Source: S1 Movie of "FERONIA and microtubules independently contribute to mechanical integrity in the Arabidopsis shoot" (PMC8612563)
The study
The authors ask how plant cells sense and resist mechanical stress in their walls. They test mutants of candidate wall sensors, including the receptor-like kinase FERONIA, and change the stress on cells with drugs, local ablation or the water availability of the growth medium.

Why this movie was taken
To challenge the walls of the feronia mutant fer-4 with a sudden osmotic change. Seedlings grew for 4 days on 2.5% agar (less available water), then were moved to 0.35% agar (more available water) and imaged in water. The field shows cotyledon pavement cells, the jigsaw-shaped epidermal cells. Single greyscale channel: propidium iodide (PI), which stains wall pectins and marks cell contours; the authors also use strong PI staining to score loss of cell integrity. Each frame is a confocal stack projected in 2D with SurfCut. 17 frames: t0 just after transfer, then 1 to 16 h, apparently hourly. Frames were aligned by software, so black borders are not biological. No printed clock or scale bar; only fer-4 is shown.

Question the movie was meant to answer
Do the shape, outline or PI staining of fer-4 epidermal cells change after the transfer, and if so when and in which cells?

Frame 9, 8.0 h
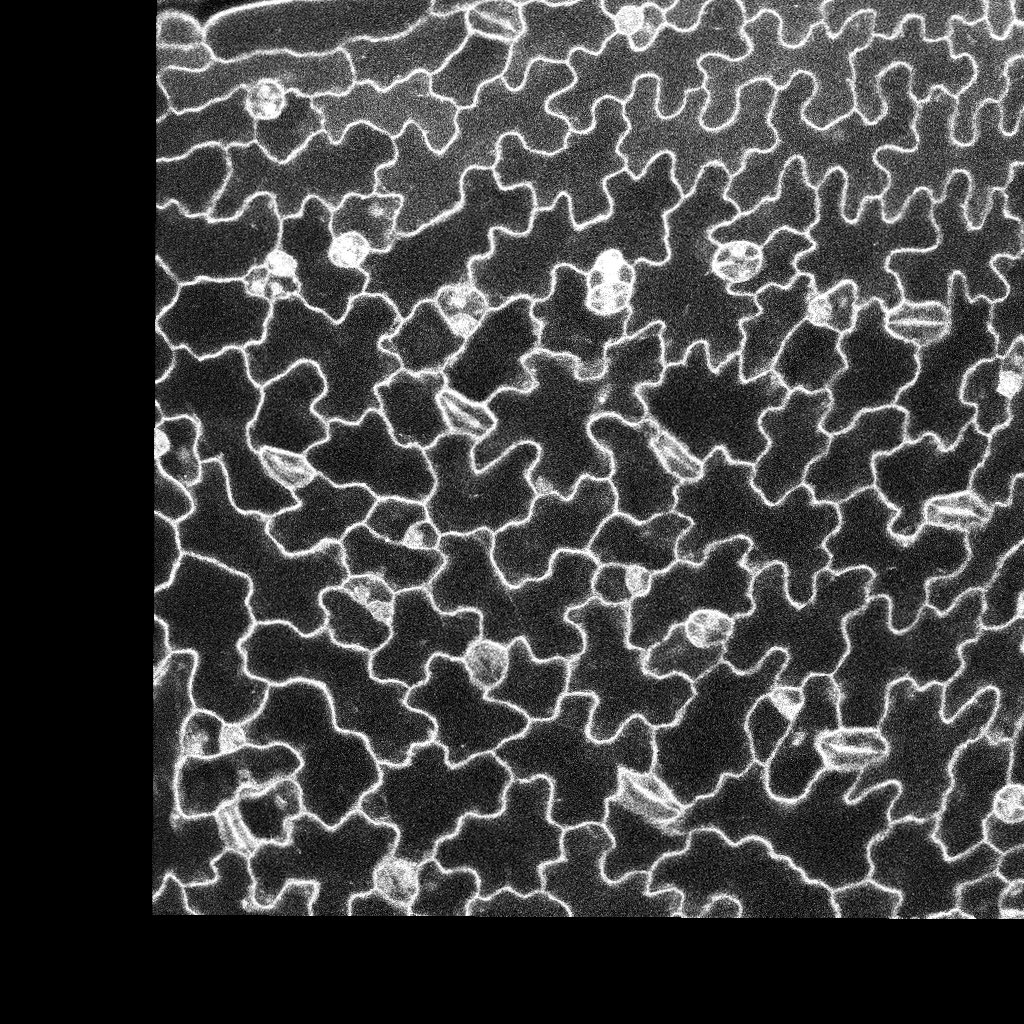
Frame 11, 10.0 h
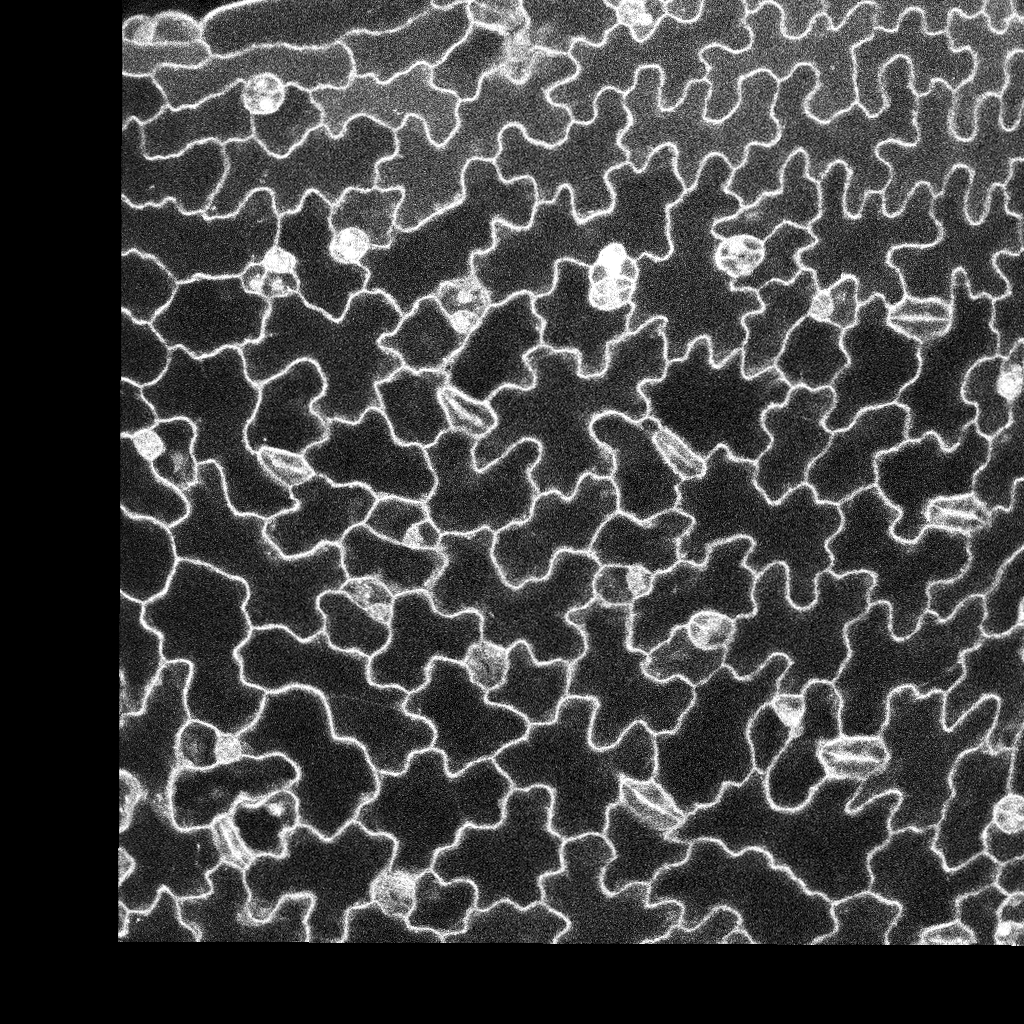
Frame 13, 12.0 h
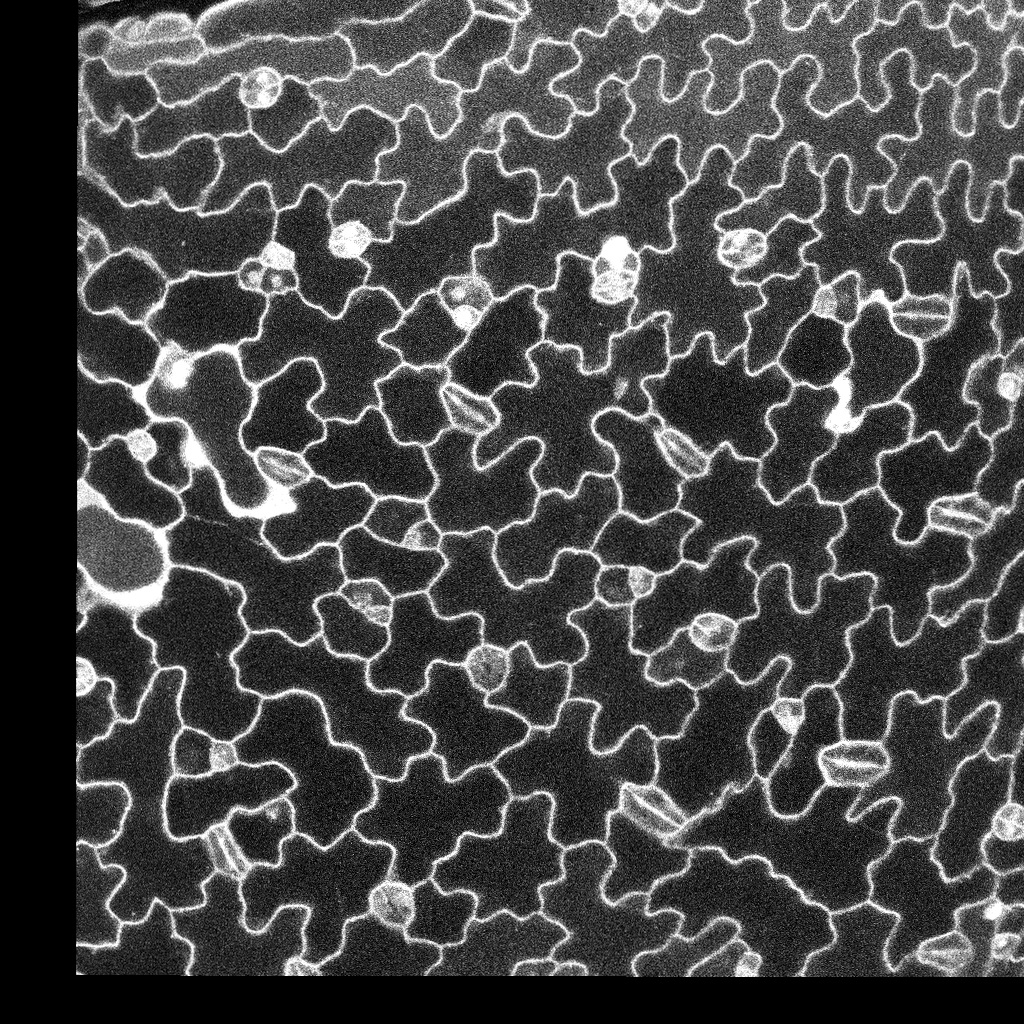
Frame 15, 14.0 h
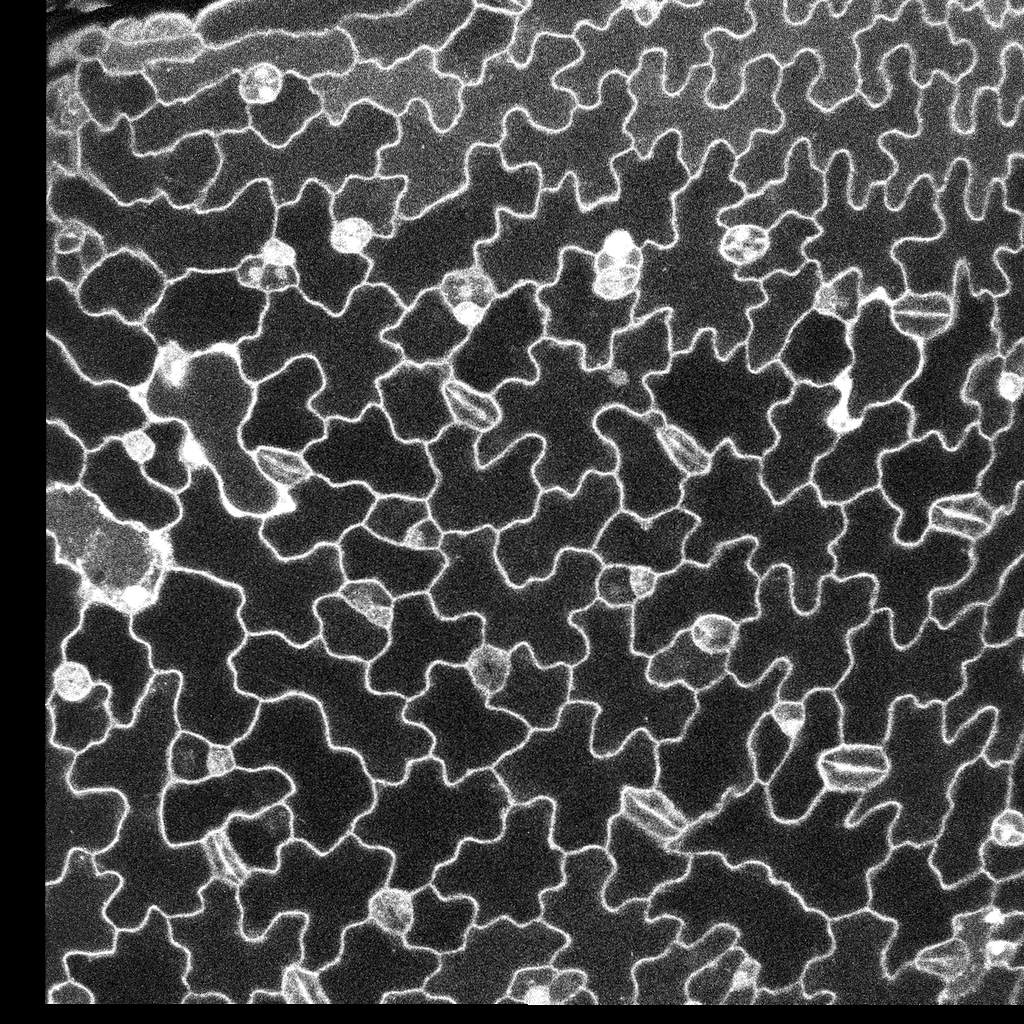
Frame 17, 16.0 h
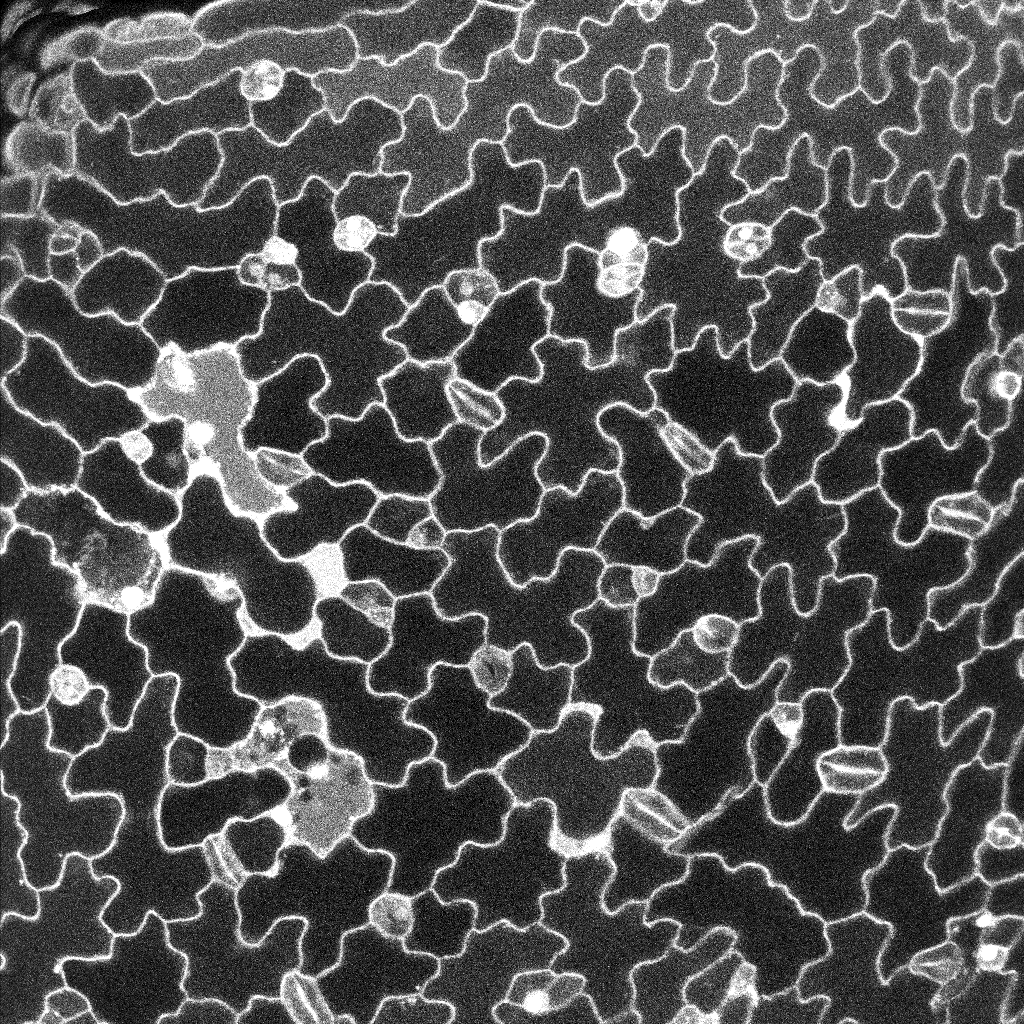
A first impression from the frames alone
Vacuoles round up and withdraw from the lobes when the plasma membrane fails, although the tissue is bathed in water. Frames: within one hourly interval these cells go from dark to having thick PI-bright material filling their lobes around a smooth, convex compartment. The bright zone is far thicker than the thin cytoplasm expected around a turgid central vacuole, so the vacuole has probably shrunk or retracted while still largely excluding dye. Established knowledge: an osmotically loaded vacuole exposed to water without a working plasma membrane should swell toward the wall and burst. Inference: either the vacuole lost solutes or water before or during plasma-membrane failure, or cytoplasmic gel swelled and displaced it. Vacuole contraction might therefore belong to the death process, and simple hypo-osmotic bursting does not easily explain it.

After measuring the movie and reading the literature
Vacuoles likely shrink inside dying mutant leaf cells
In five of six dying surface cells examined in one movie of a wall-sensing plant mutant, a dark compartment, very probably the vacuole, pulled out of the cell's lobes as dye entered, and in one of them it later spread back before filling with dye.

What cannot be tested here comes first. There is no tonoplast marker, no vacuole volume, no wild type, no second movie, and one frame an hour. The identity of the compartment and the order of events are therefore inferred.

What is seen is firm. Cotyledon cells of the wall-sensing mutant fer-4 begin taking up propidium iodide about 11 h after transfer to wetter medium. In five of six large cells examined, the dye first packs the lobes around a smooth dark compartment. In the four that could be measured, dark area fell within an hour to 0.58, 0.78, 0.82 and 0.78 of its previous value, while three intact cells did not shrink and showed no thick bright zones. The compartment became more convex and cell outlines superimpose by eye. The sixth cell was already filled when first positive, so the stage is not universal or can be shorter than an hour.

The compartment is very probably the vacuole. In two cells it later filled with dye, as a membrane-bounded space would. For one cell, the paper's own S5 cross-sections show a bright wedge beside a rounded dark space at 11 h but not at 10 h, which argues against a projection effect there. The other cells have no such check.

The claimed paradox is only partly upheld. The reader expected a vacuole in water to swell and burst once the plasma membrane failed. In one cell that follows: dark area climbs from 0.58 to 0.81 over four hours and then the space fills. I first took refilling to be more general, but the measurements speak against it: two other cells with follow-up gained no more than intact cells grew. One of these stayed retracted and unfilled for at least five hours, which favours the reader's doubt about simple rapid bursting. Why the vacuole contracts is untested. Solute loss, turgor loss, swelling of leaky cytoplasm or a transient tonoplast leak remain open; the rise in haze in two cells could be a leak or out-of-focus light.

The source text says cells 'swelled and burst'; S5 Fig shows the stage without comment. In kind it is known: wounded or blast-invaded rice cells have enlarged cytoplasm, a shrunken vacuole and often a PI-positive nucleus before collapse (also 25, 26). Lace plant death runs the other way. What remains new is the setting and one cell's partial re-expansion. I call it a new case of a known kind, useful mainly as a hint that the burst index may pool two stages.

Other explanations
1. Swelling of leaky cytoplasm displaces a passive vacuole. For: lobes filled fairly evenly. Against: it must still take vacuolar water or deepen the cell; not separable here. About 18% as the whole explanation.
2. A transient tonoplast leak that reseals. For: haze rises in C1 and B. Against: barely in N; may be out-of-focus light. About 9%.
3. Projection or depth effect. Against: S5 sections of C1, flat controls. Not checked in depth for the other cells. About 6%.
4. Plasmolysis, bright material being dye outside the membrane. Against: water bath; bright round bodies resembling stained nuclei in C1. About 2%.
C1's later area gain could be stained cytoplasm draining or condensing instead of active vacuole swelling; the area curve cannot tell.

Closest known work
Nearest, opened: PMC4802709. In rice cells beside mechanical damage, and in blast-invaded cells, enlarged cytoplasm surrounds a shrunken vacuole, often with a PI-positive nucleus, followed by collapse. Same: shrunken vacuole in a cell already letting PI in. Differs: rice, FDA, wounding or infection.
PMC4694143 (opened): tonoplast-GFP rice; vacuole shrinks for 2-3 h then collapses during infection.
PMC8248803 (opened): shrinkage then rupture, with the plasma membrane failing at vacuole rupture; in C1 dye enters at least 4 h before the vacuole fills.
PMC3466136 (opened): lace plant; vacuole swells, tonoplast ruptures, plasma membrane collapses about 20 min later.
PMC6443208 (opened): FERONIA and vacuole expansion in living roots, not death.
Not opened: PMC1190192, PMC11467418.
Left as new: the setting (fer-4 pavement cells after a water shift), and one cell's partial re-expansion, which I did not find in the passages read.

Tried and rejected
Single-component area gave C1 0.40 at frame 12; wrong, because the bright body splits the lumen; summed within the mask it is 0.58. 'ctl3' was cell B itself, and some control seeds merged at thresholds 120-140; not used. General re-expansion was considered and rejected: R and B do not exceed intact growth. First registration script failed, rerun. Searches 16, 22, 30, 31 and 37 gave no report in feronia or pavement cells; the search covers titles and abstracts of open papers only.

